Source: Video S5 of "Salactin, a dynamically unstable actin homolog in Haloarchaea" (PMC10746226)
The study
The authors identify Salactin in the rod-shaped archaeon Halobacterium salinarum, image fluorescently tagged versions in live cells, study the purified protein, and test what happens to cells when the gene is deleted.

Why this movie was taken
It is a check on the fluorescent tag. The native salactin gene is deleted, and Salactin fused at its C-terminus to msfGFP is expressed from a plasmid under a strong constitutive promoter (strain hsJZ95), so all Salactin in the cell is tagged. Other movies show cells that also keep the untagged native copy. Single panel, grey scale: bright signal is Salactin-msfGFP (488 nm laser). Live cells under an agar pad at 37°C; the caption says near-TIRF, the methods say HiLo illumination. Scale bar 10 µm. 16 frames, no printed clock; the methods give one image every 30 s for 30 min to 1 h for this kind of imaging, but the interval in this file is not confirmed.

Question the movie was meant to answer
Where is Salactin-msfGFP in cells with no untagged Salactin, what form does the signal take, and does it change over time?

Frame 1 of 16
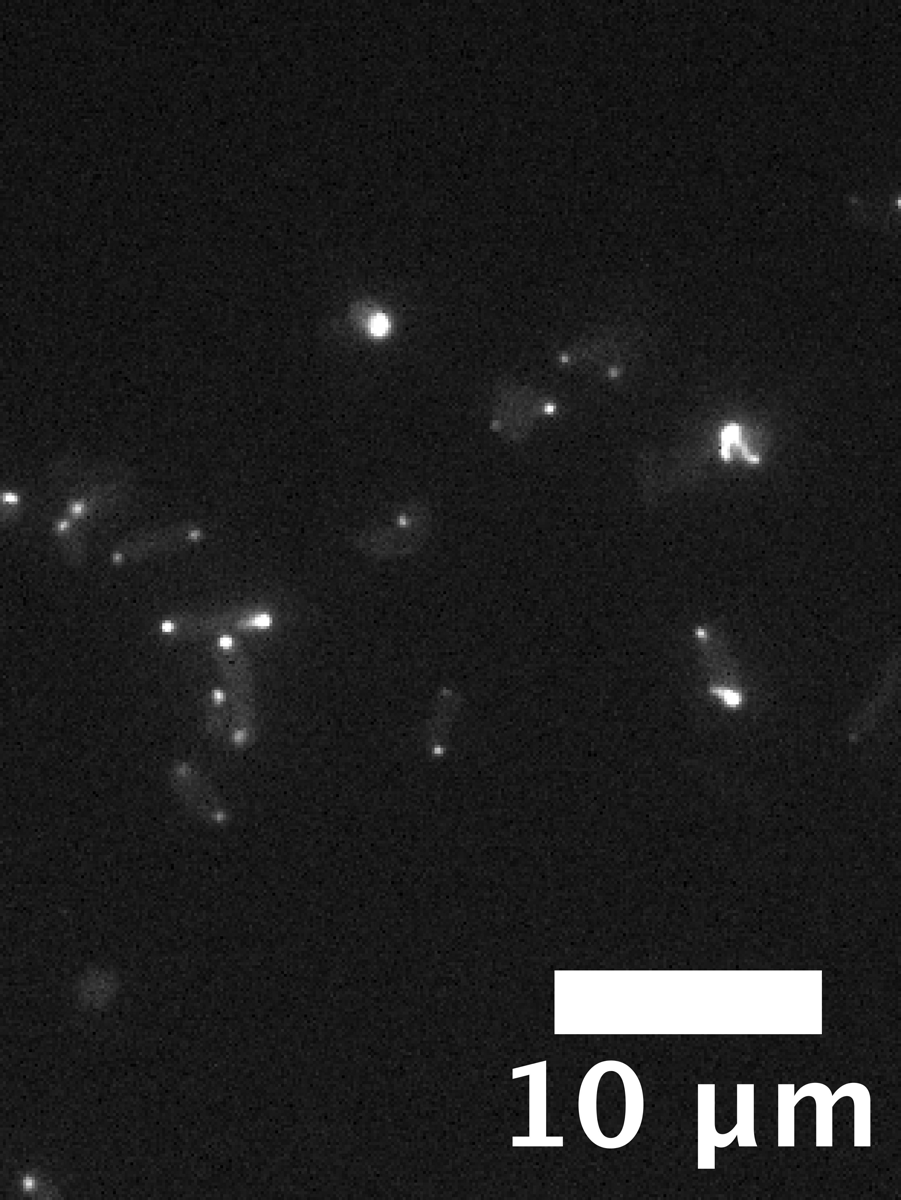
Salactin in these *Halobacterium* rods is split between a dilute pool in the cytoplasm and compact assemblies, most of them at the cell poles. Actin homologs typically bind ATP, join end to end into filaments, and hydrolyse the nucleotide as the polymer ages, so subunits can cycle between pool and filament. Here every Salactin carries msfGFP, so the movie asks whether the tagged protein alone can still find its place, assemble and turn over.

At the start, many rods hold a focus at each end, about 2–3.6 µm apart, with faint, even signal between, which outlines the cell and probably reports unassembled protein. The two poles are often unequal; whether each assembly grows on its own or draws on its partner cannot be told from one frame. In a few cells the polar signal is elongated: one has a short streak running inward from its pole, another a wedge across its pole. One cell packs very bright signal into a bent, hairpin-like structure at one end, while the rest of its body is dim, as if most of its Salactin were assembled. That could be a buckled or bundled filament, or an aggregate favoured by strong plasmid expression, which probably varies between cells. A single frame cannot separate these; growth and shrinkage would argue for dynamic polymer.

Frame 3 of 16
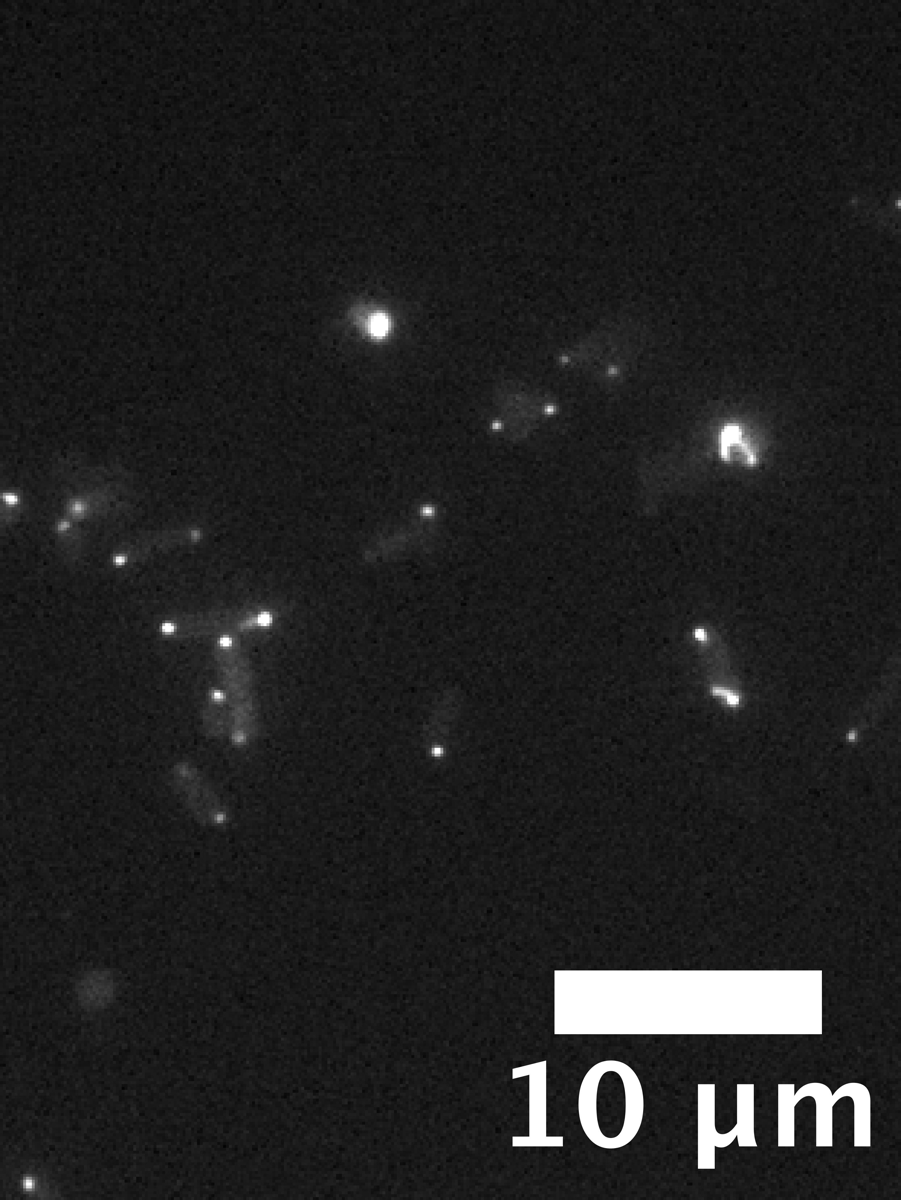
Polar Salactin is being redistributed at individual poles, the first sign here that fully tagged protein can still exchange. One pole of a squat cell goes from barely visible to a distinct focus in two steps while its opposite focus loses about a third of its signal. A rod on the left roughly doubles its lower focus, a rod at the field's edge raises a barely visible polar focus more than fourfold, and a slim rod loses its faint upper focus but keeps the lower. These cells hardly move, and several neighbouring foci stay steady, so a general focus shift is unlikely, though slight tilting could contribute. Subunits probably join and leave each polar assembly locally through the shared cytoplasmic pool; transfer between poles is not shown.

The larger structures persist but change shape: the wedge now appears as a short, bent band across its pole, slightly dimmer, while the focus at the other end of the same cell brightens by more than half. The inward streak is thinner and dimmer, and the hairpin's free arm has shifted. That suggests flexible polymer or bundles, but does not yet show growth. The rod in mid-field reorients, so its newly bright polar focus cannot be read as assembly.

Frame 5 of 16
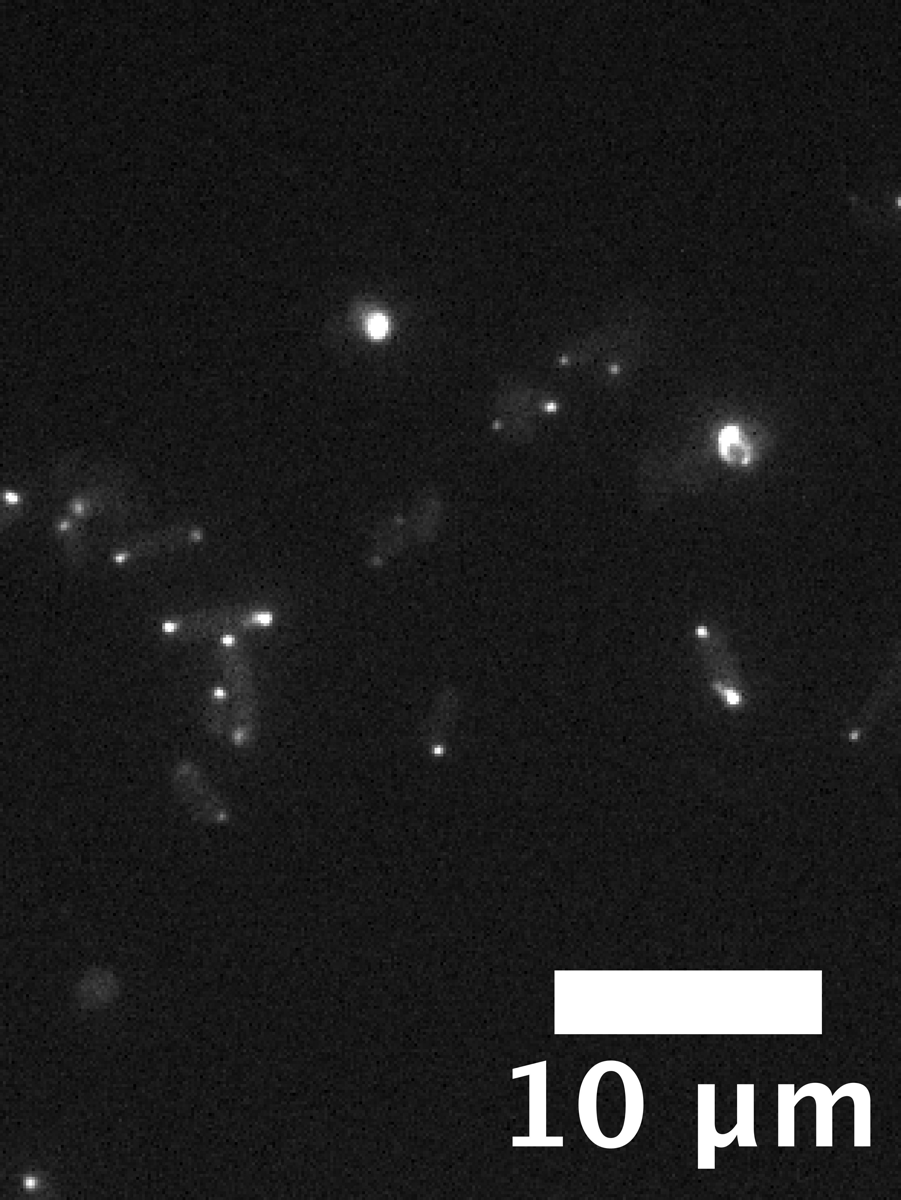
Polar Salactin-msfGFP now appears to come apart as well as build up, which strengthens the case for turnover of the fully tagged protein. In the squat cell, one focus loses more than half its signal within one frame and barely recovers, while its partner brightens by about a third, so bleaching or a loss of focus across the field cannot explain it. The mid-field rod loses its bright polar focus over two frames as its outline broadens, with faint spots left near mid-cell and the far pole. Its diffuse signal does not rise to match, and the rod is still turning, so a focus carried out of view explains this at least as well as disassembly.

The larger assemblies rearrange without dispersing. The hairpin's free arm curls in until it nearly closes a loop. The bent polar band swings so that its arm points inward along the cell as a small stub; its bright area is almost unchanged, so turning or bending is likelier than depolymerisation. Many other foci hold steady, so assemblies probably differ in stability.

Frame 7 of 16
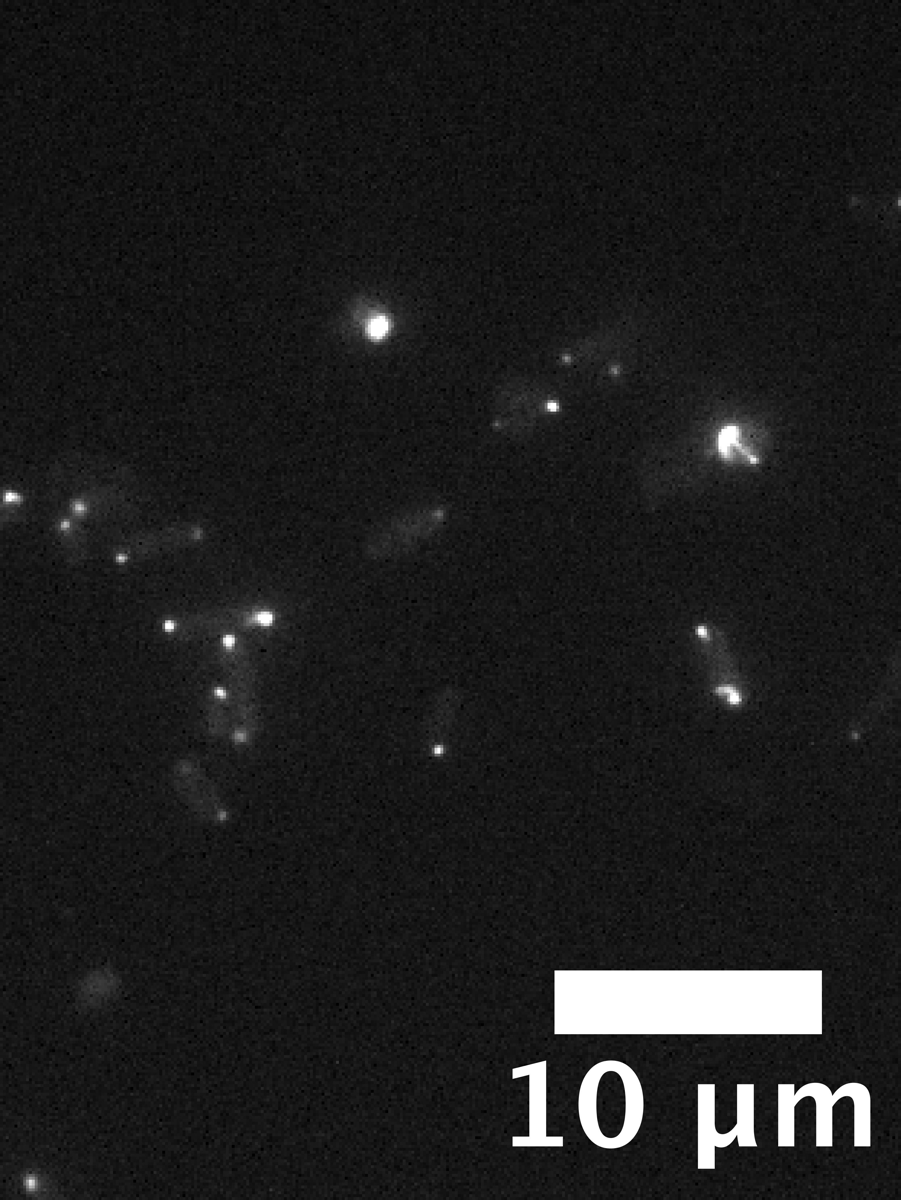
The large Salactin assemblies are bending and reorienting more than they are losing polymer. The hairpin's near-closed loop opens, and by this frame its arm projects as a thin, straight process, its tip about 1.5 µm from the centre of a bright, thick polar mass. A flexible filament or bundle held at one end and moved by thermal forces could do this; a rigid aggregate would be less likely to, although the whole structure could also be rotating. The short stub seen before has again become a hooked band across its pole within one frame, which supports bending or rotation over depolymerisation.

Turnover still looks likely at small poles. The squat cell's weaker focus fades further while its partner gains about a quarter. In the left rod the lower focus drops and the upper one edges ahead for one frame, then the lower recovers as the upper falls by nearly half. The rod at the field's edge loses about half its polar signal; its body dims only slightly, so local loss or a small tilt are both possible. The mid-field rod swings round and shows one faint polar focus, so the foci it seems to lose may only be turning out of view.

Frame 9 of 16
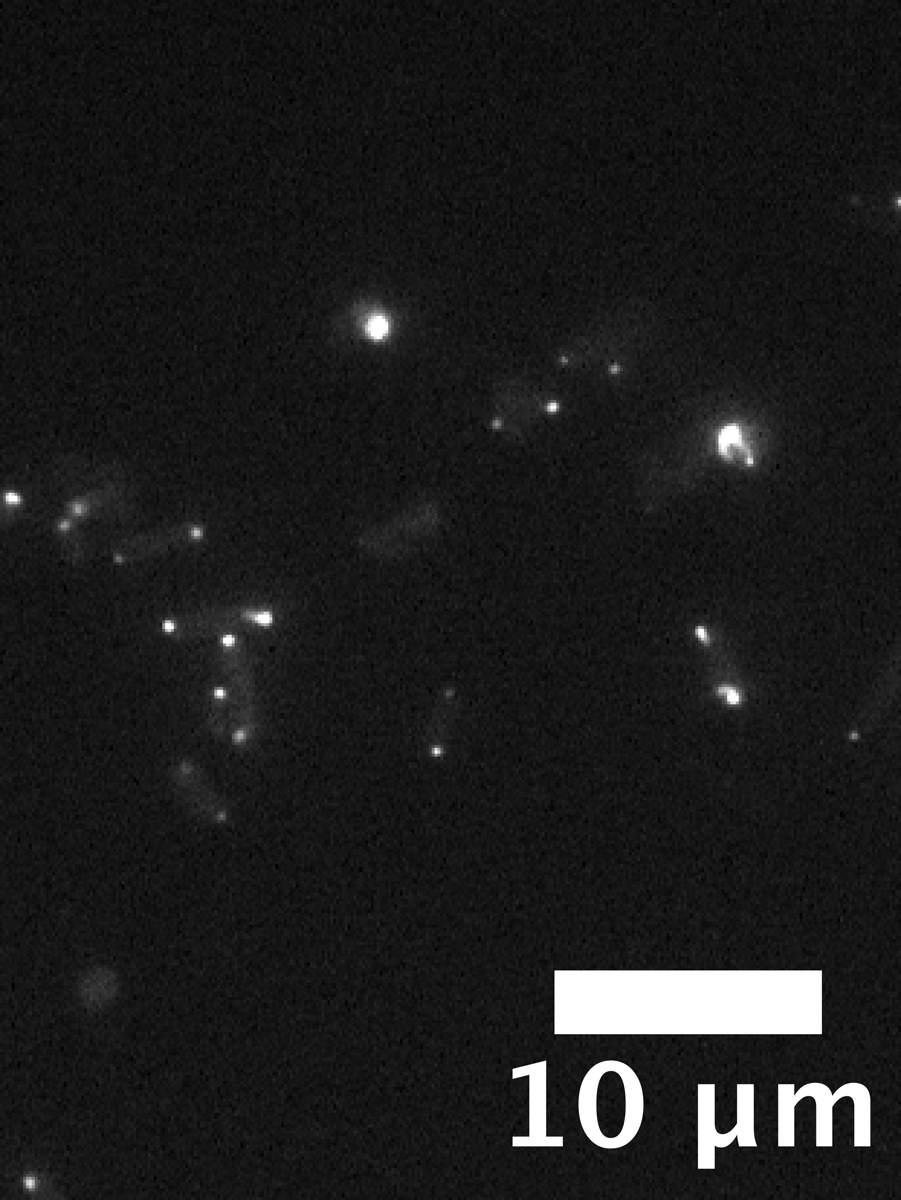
Salactin at small poles now reappears where it had been lost, which suggests that these assemblies build as well as shrink. The squat cell's faded focus more than doubles over two frames while its brighter partner loses about a sixth, and the slim rod regains a faint focus at its formerly empty upper pole. The clearest case is the stationary rod on the left: its lower focus falls by more than half as the upper more than doubles, reversing their ranking. The foci stay about 3 µm apart and the fading one stays sharp, which argues against large rocking. Two assemblies drawing on one limited cytoplasmic pool could produce this seesaw, but independent turnover or a small change in depth could too, and subunit transfer cannot be seen.

The mid-field rod shows faint foci at both ends, then only diffuse signal; its shifting still leaves disassembly uncertain.

The horizontal rod's inward streak crosses from one side of the cell axis to the other, as a tethered filament swinging about its pole would. In the cell with the hooked band, the opposite polar focus stretches into a streak about 0.7 µm long, either growth inward or a short filament swinging into view. The hairpin's arm bends back toward its polar mass and the hooked band becomes compact again, both consistent with continued bending rather than net loss.

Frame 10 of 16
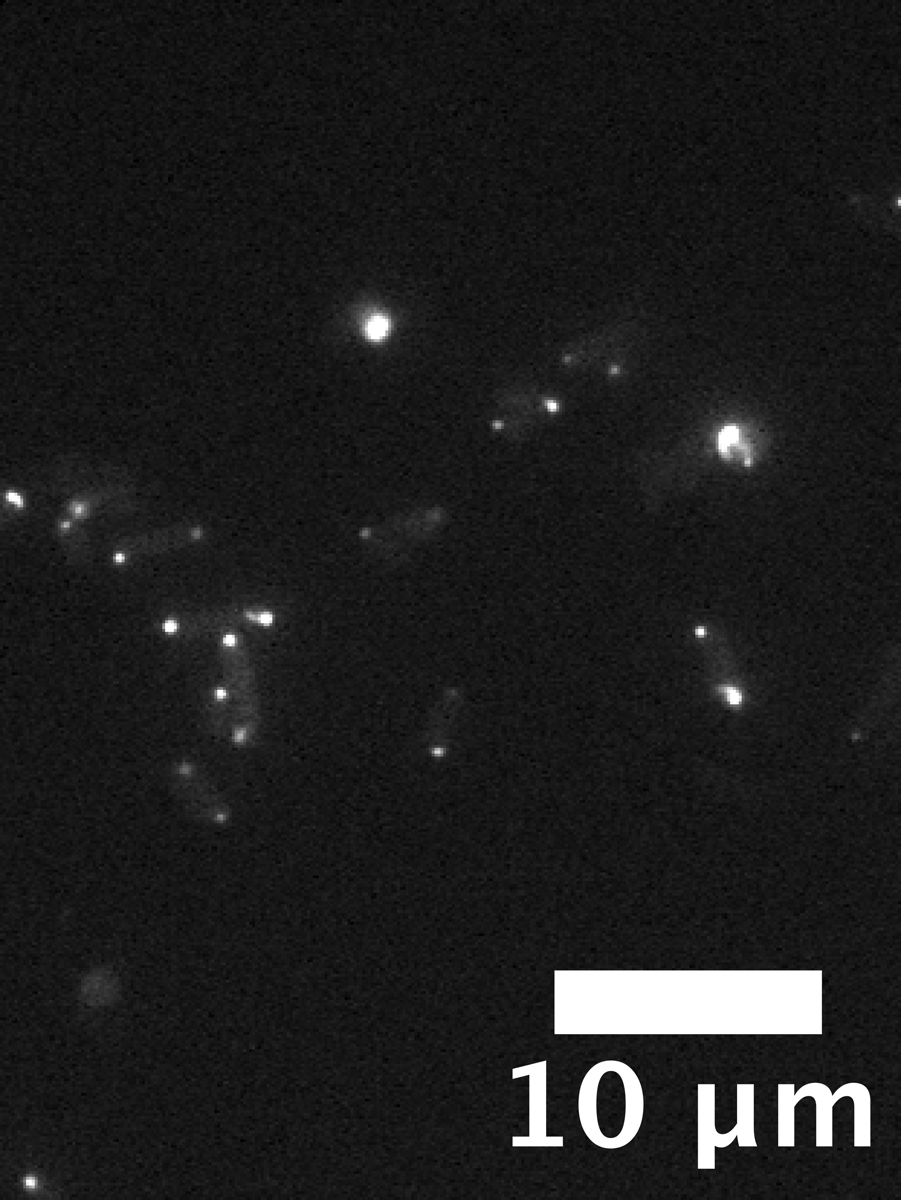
Polar Salactin reverses its balance again in the stationary rod on the left: the upper pole, which had become dominant, loses half its signal while the lower more than triples, all within one frame. Both foci keep their width and their 3 µm spacing, so the rod does not rock far. Rapid exchange through a shared pool could do this, and models of two structures fed by one limiting pool predict large opposite swings in size [PMC9246132]. A slight change in depth under this shallow illumination could still contribute.

The mid-field rod, diffuse a frame ago, shows a distinct focus at one end and a fainter one at the other. Either Salactin reassembled quickly or existing foci came back into view; this rod's history favours the second. The slim rod's upper focus spreads a little but remains.

Larger assemblies persist. The horizontal rod's streak now resolves into a compact polar spot with a thin inward extension, while the focus at its other pole brightens by about a third. The short streak opposite the hooked band draws back to a round focus, by shrinkage or by swinging out of view. The hairpin's arm stays folded near its mass, suggesting shape change without clear net loss.

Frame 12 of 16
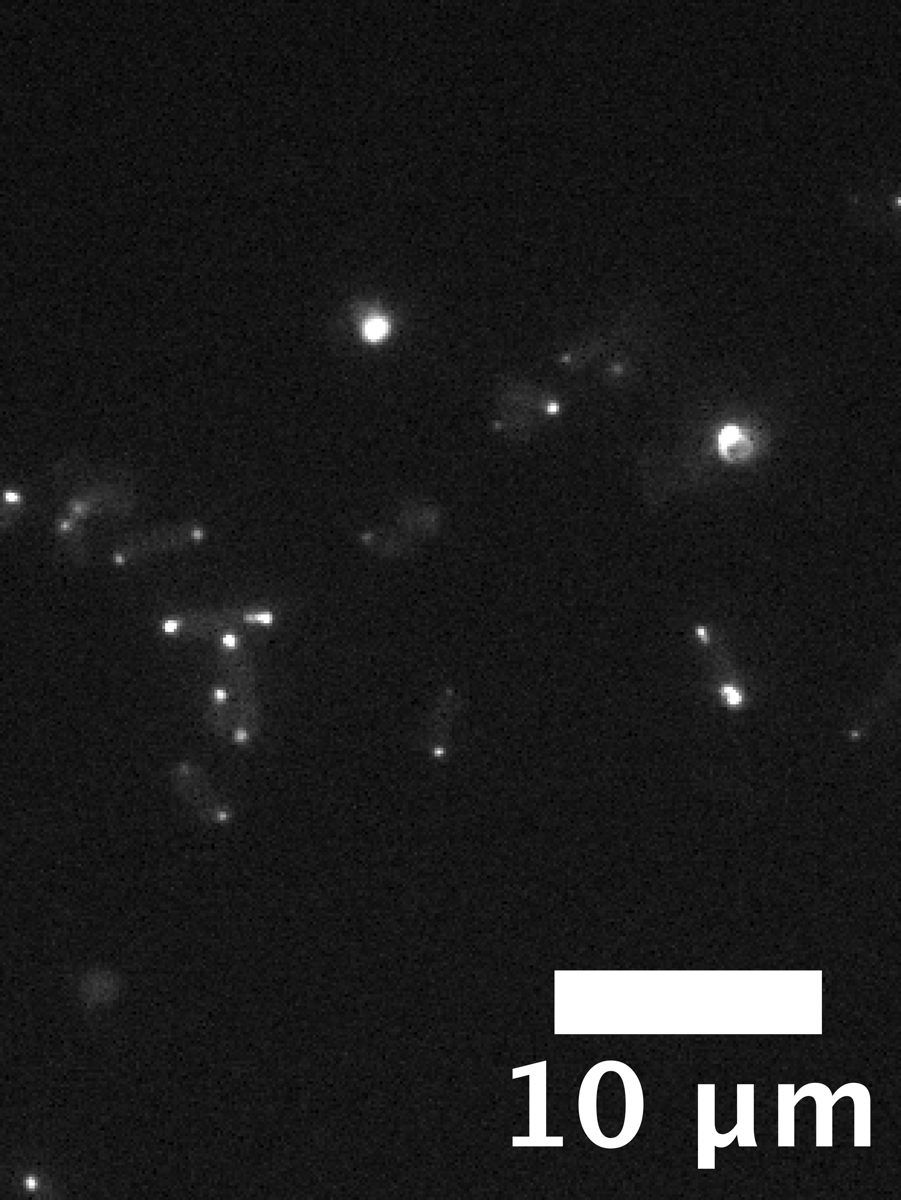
Small polar Salactin assemblies again lose signal one pole at a time. The squat cell's weaker focus, which had regrown, holds for one frame and then loses more than half its signal, while its partner dips and recovers. The left rod reverses once more: its lower focus halves within one frame as the upper brightens and becomes the stronger. Loss, return and renewed loss in nearly still cells fit local disassembly and rebuilding better than bleaching, although slight tilting remains possible. The short rod below the cluster also swaps its upper focus for diffuse signal. Subunits probably re-enter the cytoplasm, but no matching rise in the dilute pool is clear.

The mid-field rod's visible focus switches ends as its outline changes, again favouring rocking over exchange.

Some small foci briefly lengthen inward: the horizontal rod's opposite focus becomes oblong, and the focus opposite the hooked band stretches into a short streak again. The hairpin's arm curls into a small closed ring against its polar mass and stays there, while the horizontal rod's inward extension persists and lies straighter along the cell axis. The hooked band unfolds and then becomes compact. These larger polymers or bundles thus bend while remaining largely intact, so they seem more stable than the small foci.

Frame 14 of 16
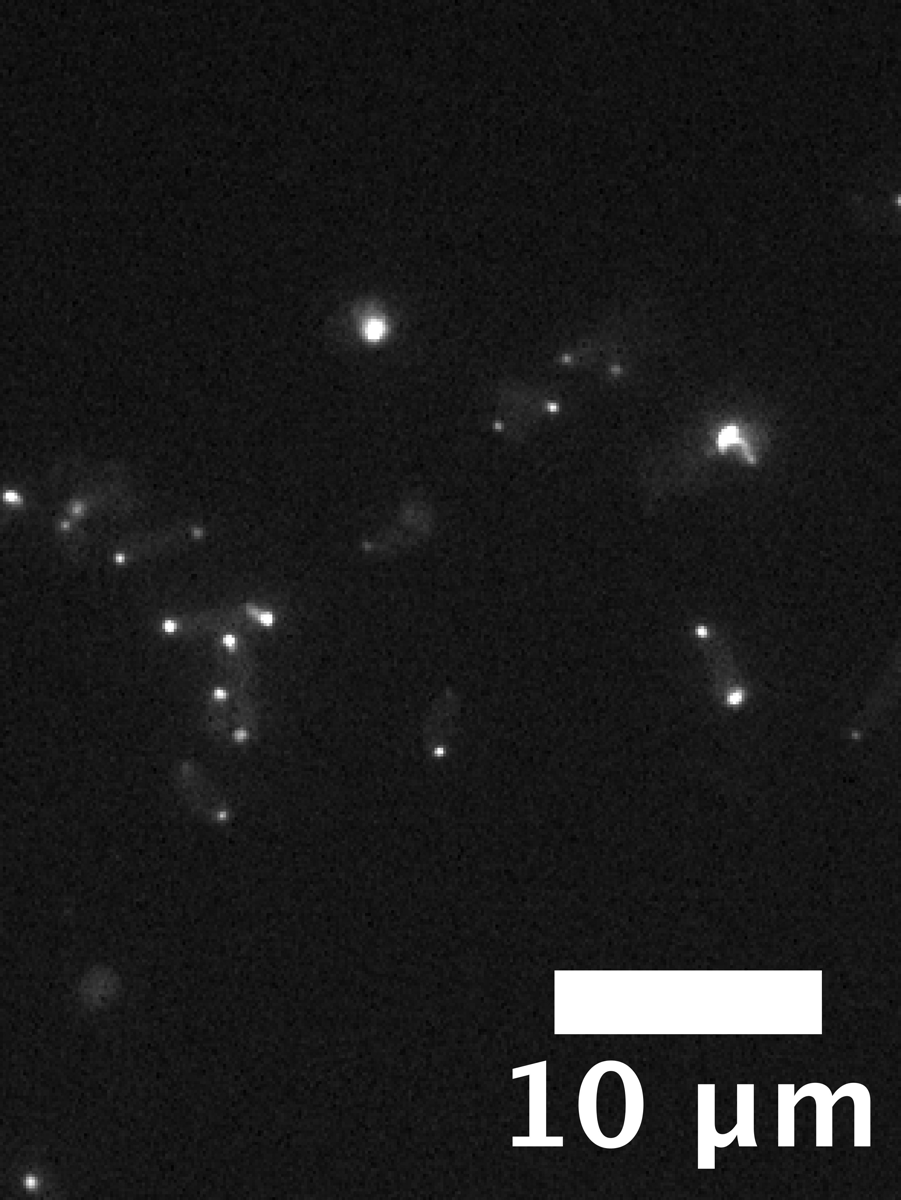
Salactin in the cell with the hooked band collapses from an extended form to a compact polar spot, the first large assembly to show a clear drop in signal. The band first points inward along the cell. Within the next frame its arm is gone, about a quarter of the signal at that pole is lost, and only a round spot remains, while the focus at the opposite pole nearly doubles after dimming a frame earlier. Sudden depolymerisation with subunits taken up at the other end would do this; an arm folding or swinging out of the lit layer would also shorten it, and transfer is not visible.

Small polar assemblies regain signal at poles that had just lost it. The squat cell's weaker focus returns in two steps to a distinct spot, while its partner brightens and then loses over a third. The left rod's lower focus recovers within one frame as the upper weakens. Opposite changes in three cells fit polymers sharing a limited pool, though slight rocking could mimic them. The mid-field rod's second focus appears for one frame and vanishes as its outline shifts, so it adds little.

The hairpin's closed ring opens into a hook and then a projecting arm, still joined to its thick polar mass, and the horizontal rod's extension pivots about 20° off its earlier line. These two look like flexible, tethered filaments or bundles that keep most of their polymer.

